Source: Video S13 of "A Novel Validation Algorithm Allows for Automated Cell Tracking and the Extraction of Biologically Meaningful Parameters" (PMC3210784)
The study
The authors develop software that finds unstained cells in time-lapse images, follows each one from frame to frame, and checks its own tracking for errors. They use it to measure features of whole cell cultures.

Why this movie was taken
It is one of 10 positions (9 of 10), chosen by hand in one dish, filmed to test how reproducible the measurements are. The cells are adult stem cells from the exocrine pancreas of rat, untreated, grown on polystyrene in medium with 10% serum at 37°C and 5% CO2. The caption says data set D, but the text gives the 10-position rat experiment as data set C (passage 31), so the label is probably a slip. Single panel, greyscale, 4x objective, no dye or fluorescent marker; brightness is optical contrast and is not a reporter. The exact contrast mode is not stated for this movie. Filming lasted about three days in total; the frame interval for this set is not stated, and there is no clock or scale bar.

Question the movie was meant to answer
How do the number, size, shape and behaviour of the cells, and the area they cover, change over time at this position, if at all?

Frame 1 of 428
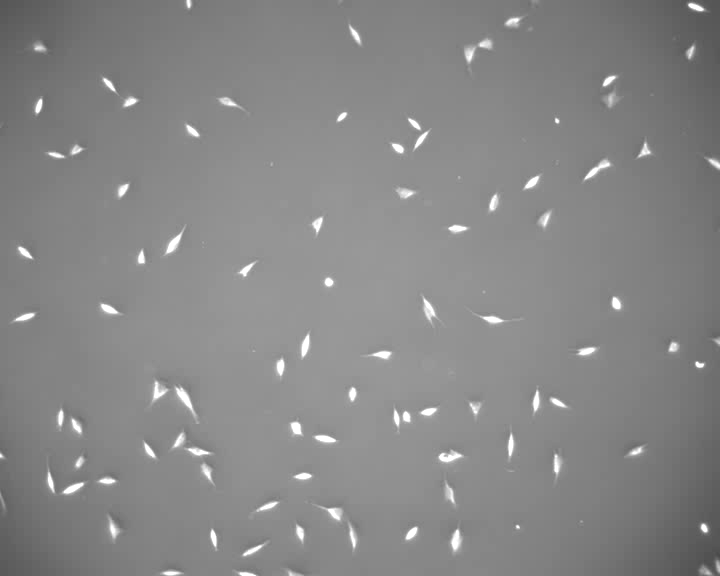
These are adult stem cells from rat pancreas, growing as separate, crawling cells on polystyrene. Cells like these generally grip plastic through integrins bound to adsorbed serum proteins, pull themselves along with actin and myosin, and divide under the drive of serum growth factors. To divide, an adherent cell rounds up, splits, and its two daughters respread. Nothing is added here, so the film tests what the population does by itself: whether divisions outpace losses, and whether crowding alters cell shape, movement and the area covered.

The culture starts sparse. Roughly 90 cells occupy only a few percent of the surface, and most have free plastic on every side, so contact should limit few of them. They are already attached and polarised: most are short spindles, some draw out one or two long, thin processes, and a few are flattened into triangles with several corners pulling on the substrate. Thick, compact bodies probably look brightest because they bend light more, while spread cells look fainter. A few cells are round and compact; one frame cannot tell whether these are in mitosis, loosely attached or dying. Several close pairs may be recent sisters or chance neighbours. The tiny bright specks are probably debris.

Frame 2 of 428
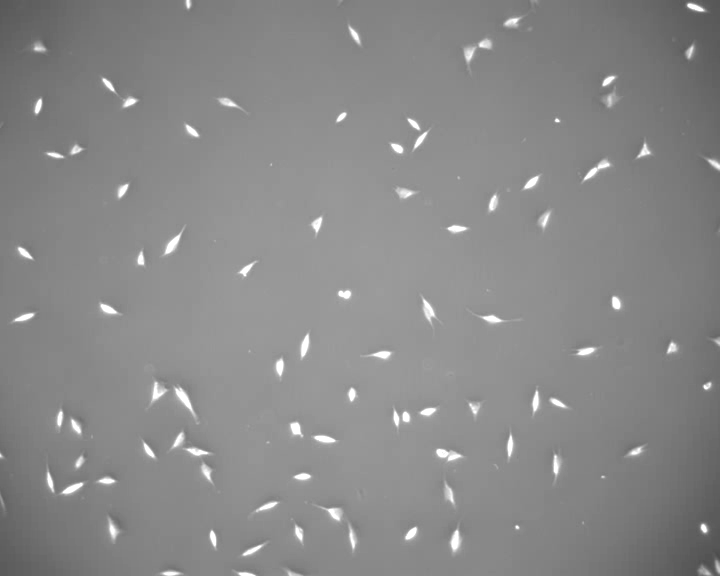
One compact, round body in open space near the middle now shows two touching, unequal lobes, and it has moved by about twice its own width while nearly all the spindle cells barely moved. A cell in cytokinesis could show two lobes, but a dividing cell usually keeps its place on the plastic. The drift therefore favours a loose pair, or a dying cell that is blebbing, which has rolled over so that both lobes show. Two lobes alone do not prove mitosis. A second small, round body near the right edge shifted too, but it has not divided, so it may also be loose or dying.

The spread cells keep their shapes and directions, so their crawling is slow relative to one frame. One compact cell toward the right has become more triangular, probably extending its edges onto the substrate.

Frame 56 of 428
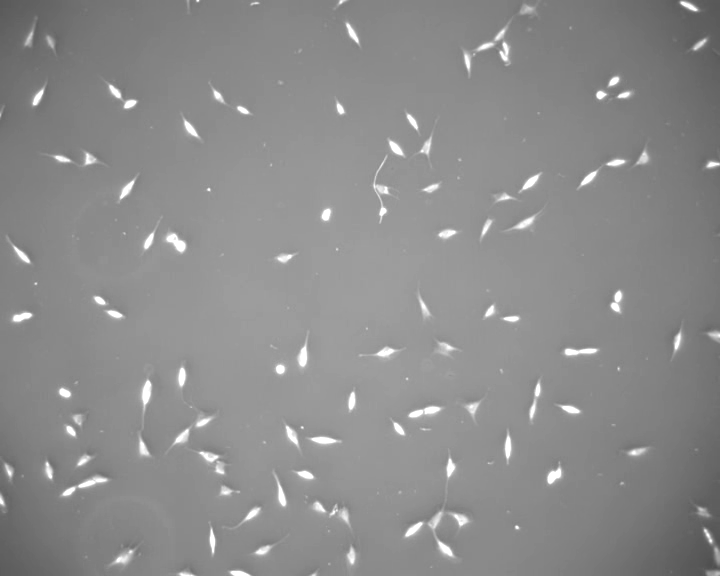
The population is proliferating: from roughly 90 cells it now has about 115 to 120, and many of the gains trace to divisions within view. The cycle repeats across the dish. A spread cell loses its processes, rounds up, splits, and its daughters lengthen again, as with the pairs near the left edge and toward the upper left. The compact cell on the right stayed unspread until about frame 28, lengthened, and by frame 42 was two attached daughters, so it was viable. Rounding probably reflects mitotic loosening of adhesions and cortical tension; respreading would rebuild both grip and polarity.

Daughters mostly stay close, so growth creates local pairs and small clusters while most plastic remains bare, and the cells still show little sign of crowding.

Not every two-lobed body is a division: the one near the middle tumbles, drifts off by about frame 20 and leaves no attached daughters, so it was loose or dying. The long curved strand among cells above centre appeared only recently and looks like drifting fibre rather than a cell process.

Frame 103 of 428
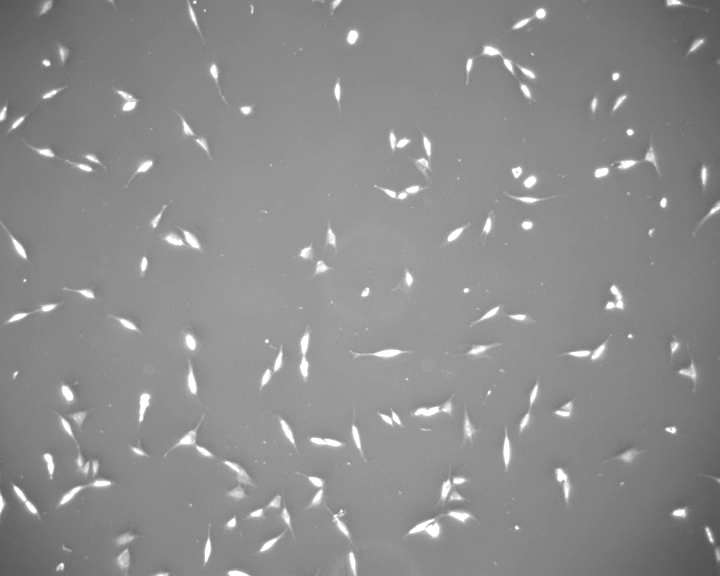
The culture keeps growing through staggered divisions, rising from about 115 to 120 cells to roughly 145 to 160, while most of the plastic, nearly nine tenths, stays bare. In the lower centre, a spindle cell pulls in, is round by frame 78 and has split by about frame 90 into two end-to-end daughters along its old long axis. Its neighbour's daughters lie side by side instead, so this alignment is not fixed. In other cultures, the edges left attached as a cell rounds, at the ends of its retraction fibres, help orient the mitotic spindle (PMC4910015), which probably contributes here.

That neighbour, a spindle beside an earlier pair, stays elongated until about frame 78, is round by 82 and split by 88, so the rounded state occupies only a short part of the cycle. One member of the earlier pair has already rounded and divided around frames 66 to 74, as expected in an unsynchronised population. The long horizontal cell nearby has not divided.

Sisters elongate and edge apart slowly, leaving local clusters. Several small round bodies at upper right could be loose or dying cells, but losses remain below gains. The long strand drifted away entirely, supporting the fibre reading.

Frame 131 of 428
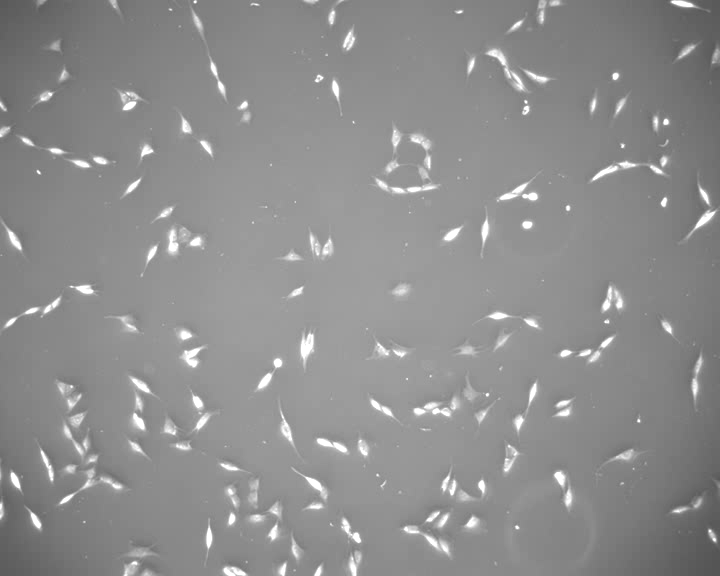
The culture is still expanding through unsynchronised divisions, from about 145 to 160 cells to roughly 190 to 210, although wide areas of plastic stay bare. The long horizontal cell near the centre had merely not yet divided: it withdraws its processes and is round by frame 106, elongates and splits within about 14 frames. Its daughters separate roughly along the old long axis, which supports but does not prove orientation by retained adhesions, then flatten into thin, many-cornered shapes. Their dimming probably reflects spreading of the cell body as adhesions and actin protrusions rebuild; regaining a spindle shape is slower.

Divisions also build multicellular structures. In the upper middle, a loose arc of neighbours gains cells and links into a ring around bare plastic, probably through division plus contacts between processes. To its right, a compact cell beside a curved spindle elongates by frame 106 and pinches into two lengthening daughters by about frame 111, so it was a mitotic cell. Another round body beside it drifts away and becomes irregular, probably dying. Gains still exceed losses.

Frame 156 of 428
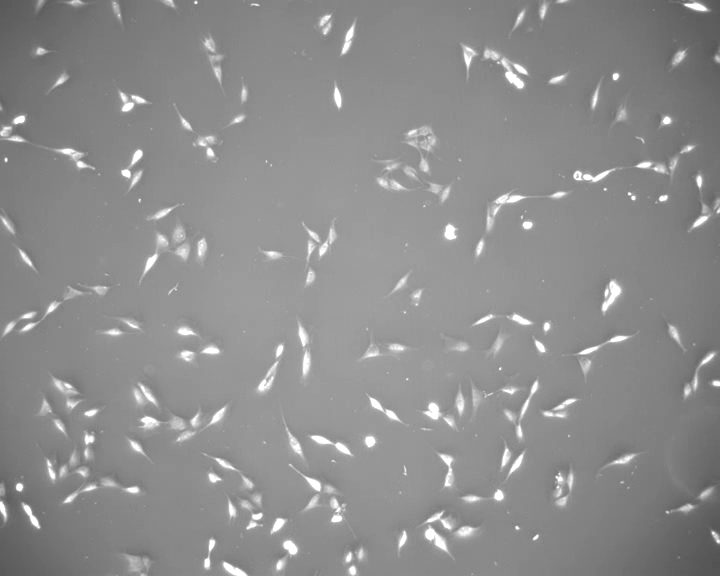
The population keeps growing through scattered divisions, to roughly 230 to 250 cells covering about 16% of the plastic, but its multicellular patterns prove temporary. The ring in the upper middle opens within about eight frames as cells along its top round up; they then respread as a thin, compact patch. Mitotic rounding probably pulled in the processes that closed the ring.

Division also makes links. To the right of the ring, a spindle cell rounds up and within about four frames has become two end-to-end daughters. They lengthen over the next ten or so, and the upper one reaches the neighbouring cells to form a bent chain. A thin, flat cell near the centre also rounds up and divides, so broad spreading is no exit from the cycle.

By contrast, a round body near that chain has kept its place and shape since about frame 60, far longer than these mitoses, so it is probably arrested, or dead but still attached. The rounded, lobed cell nearby could be entering division or blebbing.

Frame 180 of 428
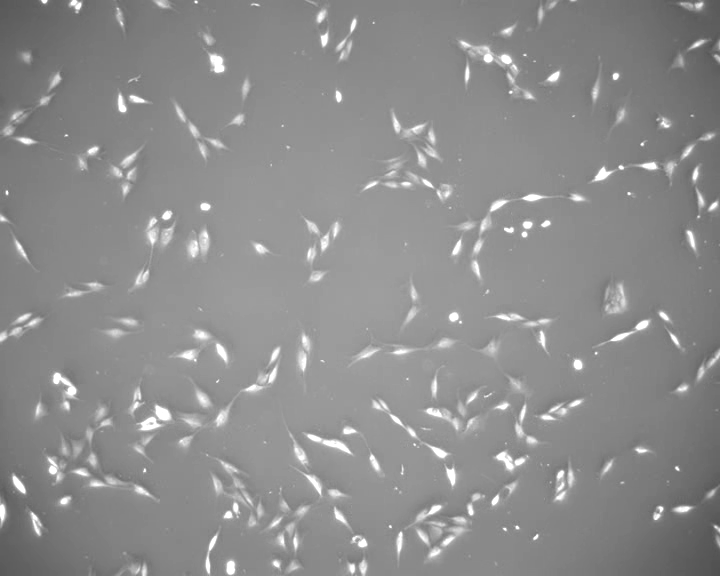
The culture is still growing, to roughly 275 to 300 cells, as divisions feed neighbouring chains. The lobed cell below the bent chain was dividing, not blebbing: within four frames it is two cells, which flatten, lengthen and line up against the chain. The round body beside them stays fixed and unchanged while smaller loose bodies drift past it, so it remains attached but arrested, or dead.

Farther right, a spindle cell shortens and thickens, then within about four frames becomes two end-to-end daughters, again along its old axis. A triangular cell separates from a nearby pair, narrows into a spindle and then rounds up, perhaps entering mitosis.

The bright, compact mass at right flattens into a thin patch within about eight frames and stays flat, probably as protrusions and new adhesions spread it over the plastic. In the upper middle, the compact patch loosens into narrow spindles, so that flat state was also temporary. Flat cells below centre keep thin links, but much of the plastic remains bare.

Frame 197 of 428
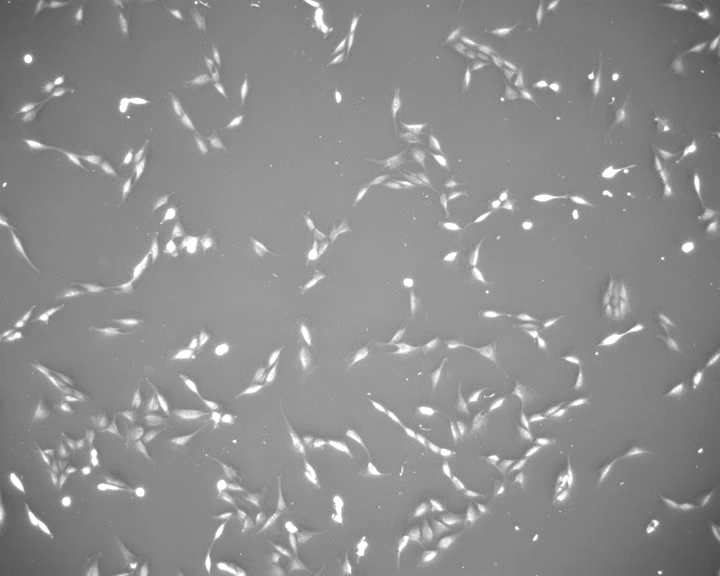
The population is still growing, to roughly 320 to 345 cells, and several neighbours now divide close together in time. At lower left, two thick, adjacent cells round up and pinch within about three frames, and their daughters are flat in the cluster by about frame 189. Above them, two flat, side-by-side cells round up almost together and give at least three respreading cells. Such pairs may be relatives that inherited similar cell-cycle timing, as seen in lineage-tracked cultures (PMC7018508), though I have not traced their parentage. The culture as a whole remains unsynchronised.

Mitosis also remodels the links. A cell bridging the lower-left cluster to the group on its right rounds up and divides, leaving a gap, probably because it withdrew its processes. The bent chain on the right likewise breaks into shorter pieces as one member rounds and divides. Meanwhile spindles at left join into a longer chain. Small loose bodies drift around the bent chain without spreading and are probably dead, but the larger round body there holds its place, so it is still attached rather than loose.

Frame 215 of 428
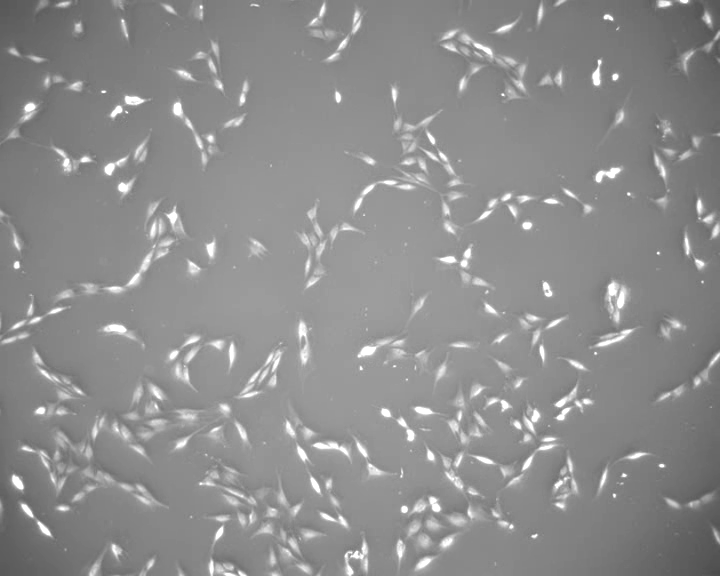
The population is still growing, to roughly 375 to 410 cells, and neighbours again divide close together. In a spindle group left of centre, several cells round up within about six frames. By frame 209 the cells form a flat, many-celled patch, then narrow into a parallel bundle. Its members probably rebuild adhesions first and align with each other as they regain polarity.

Just left of it, a round cell beside a small cluster divides within three frames, and its daughters lengthen into an arc with their neighbours. A spindle cell releases its hold on the lower-left cluster, shortens, then stretches out into this arc, so neighbours can change contacts without dividing.

The bent chain on the right re-forms: members that round up around frames 199 to 203 give lengthening cells that bridge the earlier gaps. Meanwhile chains at lower right fragment as cells round up. The flat patch farther right also thickens after about frame 209, perhaps because members are entering mitosis, so it has not settled into a permanent flat state.

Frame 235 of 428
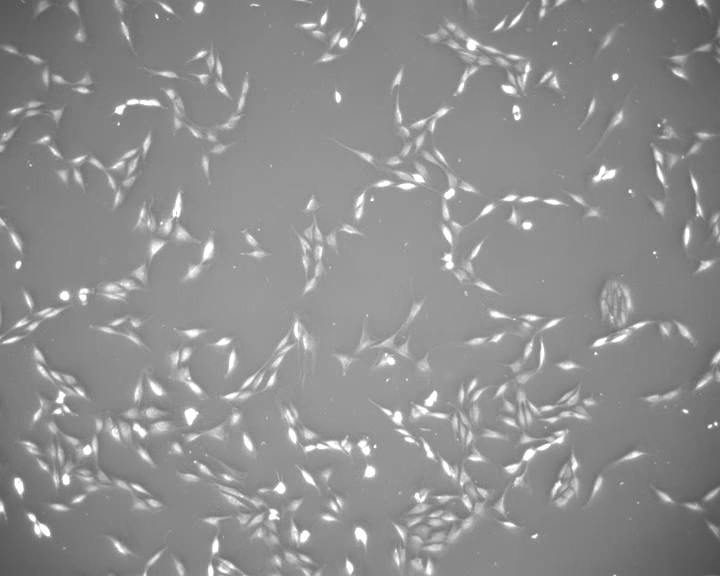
The culture is still growing, to roughly 430 to 470 cells covering about 28% of the plastic, and whole local groups now divide close together. In the flat patch at the lower edge, many cells round up around frames 220 to 227, then flatten by frame 232 into a denser mosaic of smaller cells. Shared ancestry with similar cycle timing is a likely cause, though local signals could contribute. In the flat patch farther right, cells round and divide one or two at a time from about frame 215 to 229, and by 233 it is a flat sheet of closely packed, narrow cells. Its thickening was therefore mitotic, but staggered.

An isolated flat cell left of centre rounds up by frame 225, splits by 228 and has respreading daughters by 232, so this rapid sequence needs no neighbours. Rounding also breaks the long chain at left, while cells at lower right lengthen and link again after division. A small two-lobed body drifts far up the dish without attaching, so it is probably loose or dying. Much plastic remains bare.

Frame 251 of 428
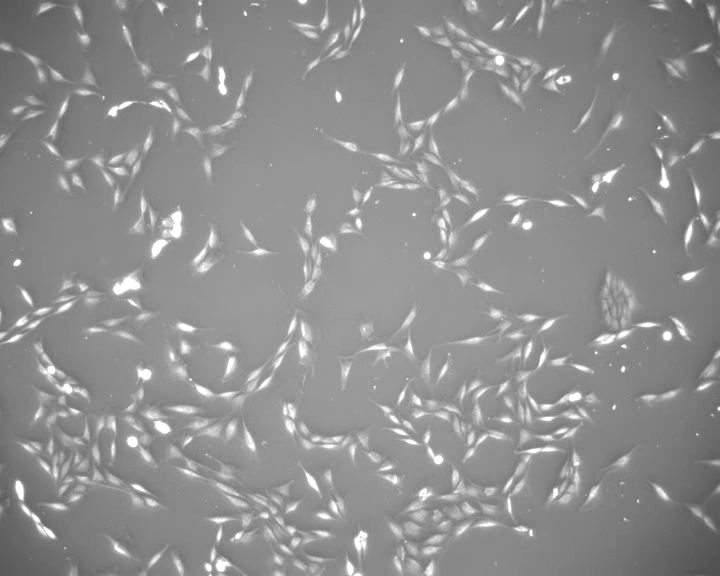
The culture is still growing, to roughly 500 to 545 cells, and local waves of division again reshape its links. Left of centre, a cell bridging an upper cluster to a chain thickens by frame 246 and is round by 248, opening the bridge; by 251 it is elongated, probably dividing. Cells in both connected groups also turn compact from frame 246, so several neighbours are probably in mitosis together. Shared ancestry or local signals could explain this timing.

Just right of them, one of two neighbouring spindles rounds at frame 240, and by 246 its probable daughters are lengthening beside the other cell. Its partner does not round with it, so contact alone does not force synchrony. Farther right, thick cells at the end of the central network give way to several smaller ones that extend toward the next group, nearly closing that gap.

Many rounded cells along the lower edge have respread as spindles, making the groups denser while open plastic persists above. The isolated mosaic at right remains tightly packed, so free space alone does not make cells disperse.

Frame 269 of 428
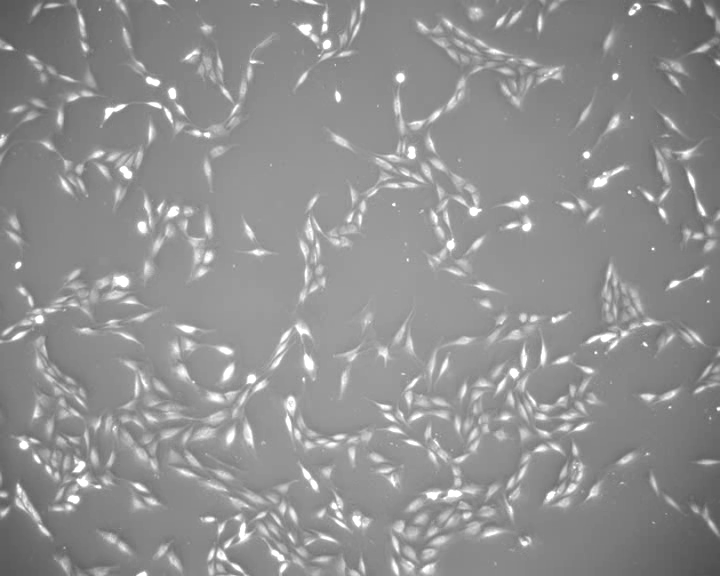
The culture is still growing, to roughly 580 to 630 cells, and mitotic daughters are now joining neighbouring groups. The compact masses in both groups left of centre disperse into several flat cells by frames 254 to 257, supporting near-synchronous mitosis there. The upper group then extends to the adjacent pair, forming an arch by about frame 263. A member of that pair rounds at frame 266 and leaves smaller cells by 269, yet the arch holds, so mitosis need not break a link where other cells still bridge it.

Below, rounded cells divide and respread within about three to six frames, thickening the connection between the lower-left network and the diagonal chain. More cells there round up by frame 269, so denser contact has not visibly stopped division.

The isolated mosaic at right is no longer isolated: its cells lengthen, and its base meets the chain below, probably as adhesions and protrusions reorganise. To its upper left, rounding cells break another chain. Large areas of plastic remain bare.

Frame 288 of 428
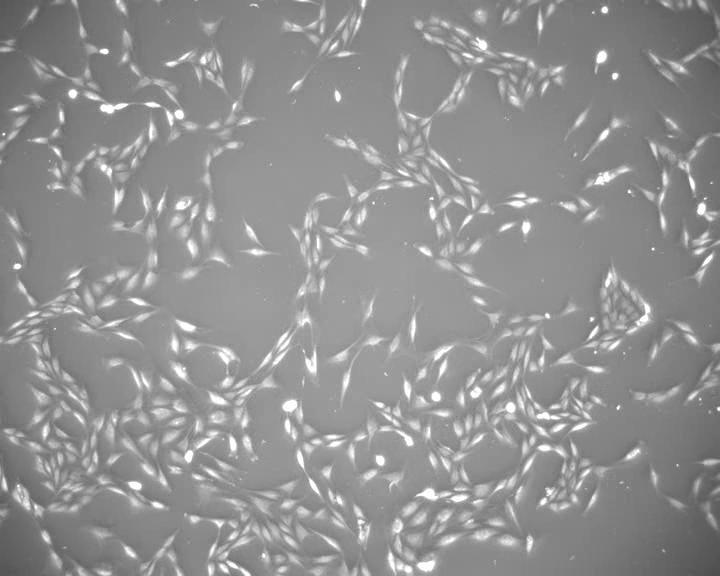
The culture is still growing, to roughly 695 to 755 cells, and divisions continue inside the densest network. At lower left, one set of rounded cells has respread by frame 272, and another nearby is round at frame 275 and flat by 279, so crowding there has not visibly blocked mitosis. Just right of them, two neighbouring spindles stay elongated until frame 275, are both round side by side by 279, and give lengthening daughters by 285. This is another near-synchronous pair, though their ancestry is unknown.

A spindle at the mouth of an open loop above rounds by frame 282. Its probable daughters then stretch thinly along the open side, nearly closing the loop, probably as new protrusions meet neighbouring processes.

The fixed round body beside the right-hand chain changes at last: a neighbour's daughters have settled against it, and from about frame 275 a tapered cell with a process occupies its place. Either it has respread, or a daughter has crawled beneath it.

Links remain changeable. The arch left of centre parts at its top, while its left limb joins the network below. At the right corner of the mosaic, cells round up around frame 284 and the rightward connection is gone by 288, while the leftward one holds. Broad bare areas persist.

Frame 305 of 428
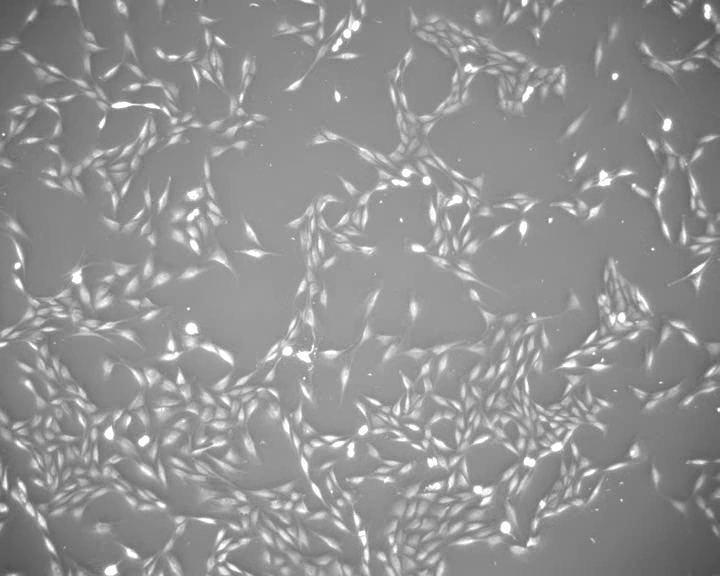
The culture is still doubling, reaching roughly 800 to 870 cells over about 46% of the plastic, nearly three times its number near frame 180. If the frames evenly span three days, that is a doubling time of roughly 14 hours, with no visible slowdown from crowding.

In the dense patch at the lower edge, many cells round up around frames 290 to 294 and are flat, smaller and tightly packed by 299 to 302: another local wave of mitosis. At the top, three spindles of one group round up at frames 303 to 304, and by 305 the lowest has split, giving four rounded bodies in a line along the old cell axes.

Division also helps bridge open plastic. A many-cornered cell right of the central column rounds by about frame 297, and its probable daughters stretch end to end by 299. Its neighbours and their processes now form a thin link between the column and the right-hand network. At the column's foot, a long cell turns compact by frame 303 and ragged by 305; it could be entering mitosis or blebbing as it dies.

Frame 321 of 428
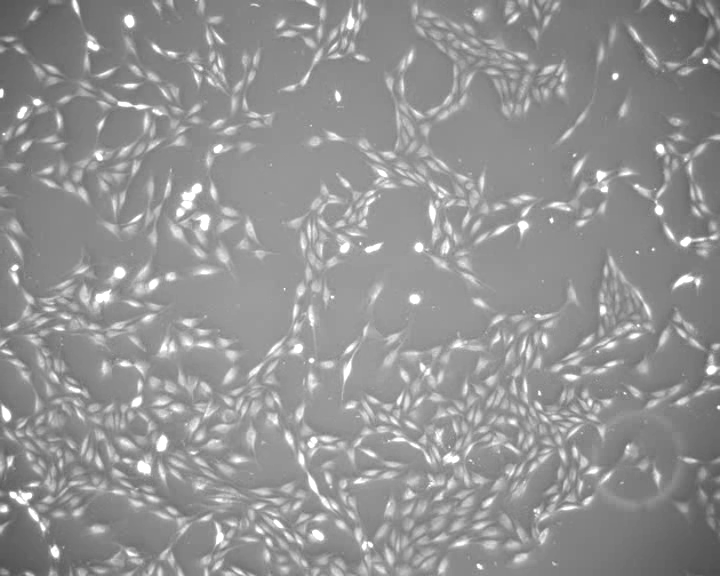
The culture is still growing, to roughly 910 to 990 cells, and division remains common where cells are dense. Spindles lining a bare gap in the lower-left network are still elongated at frame 310. By frame 313 a row of rounded cells, several probably fresh daughters, occupies that edge, and by frame 318 most have flattened or lengthened back into it. Above, a round cell splits by about frame 310 and joins a flat cluster as its neighbours also divide.

The rounded cells at the top become three daughter pairs by frame 308 and respread, so three neighbours divided within about five frames. Left of centre, rounding starts around frame 313 and leaves a tight cluster of round cells by frame 321, probably another local mitotic wave.

Death occurs alongside this: the ragged cell at the column's foot breaks into small bodies by frames 308 to 310, favouring apoptotic fragmentation over mitosis, though without a death marker the pathway is unproven. Such losses remain rare beside the divisions.

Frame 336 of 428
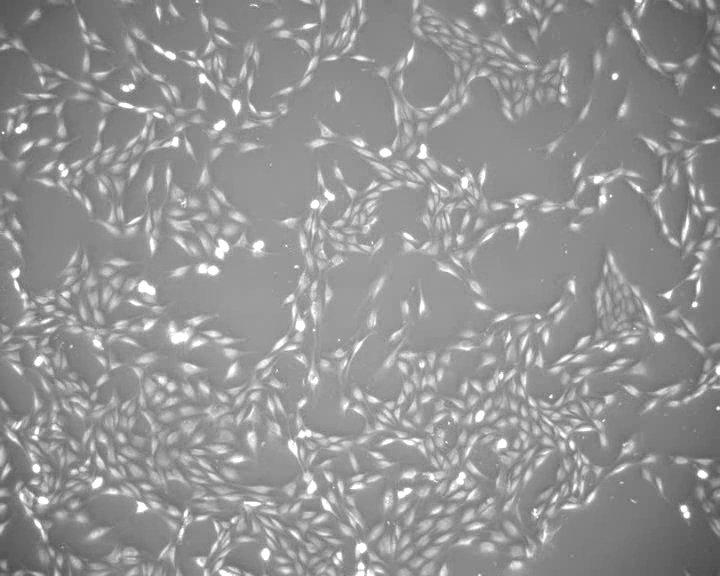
The culture is still growing, to roughly 1,040 to 1,130 cells, with division continuing both inside dense sheets and at free edges. The tight cluster left of centre was a mitotic wave: it is mostly flat by frame 326, and late dividers join the patch by 331. Below it, another group spreads into broad, fan-shaped cells by frame 329. A spindle between them stays long until frame 331, thickens by 333 and is two round, end-to-end daughters by 336. In the packed lower-left sheet, two bright round bodies at frames 331 to 333 flatten back by 336, so contact there has not visibly stopped the cycle.

At lower right, a cell rounds around frame 325, and lengthening cells, probably including its daughters, then bridge bare plastic toward the neighbouring group.

A flat cell in a gap of the lower-left network rounds at frame 323, is cleft in two at 324, and its daughters have moved apart by 327. They look ragged at first, with a few small bodies nearby, but by frames 333 to 336 both have flattened and lengthened. This was mitosis rather than death, and the daughters help to narrow the gap.

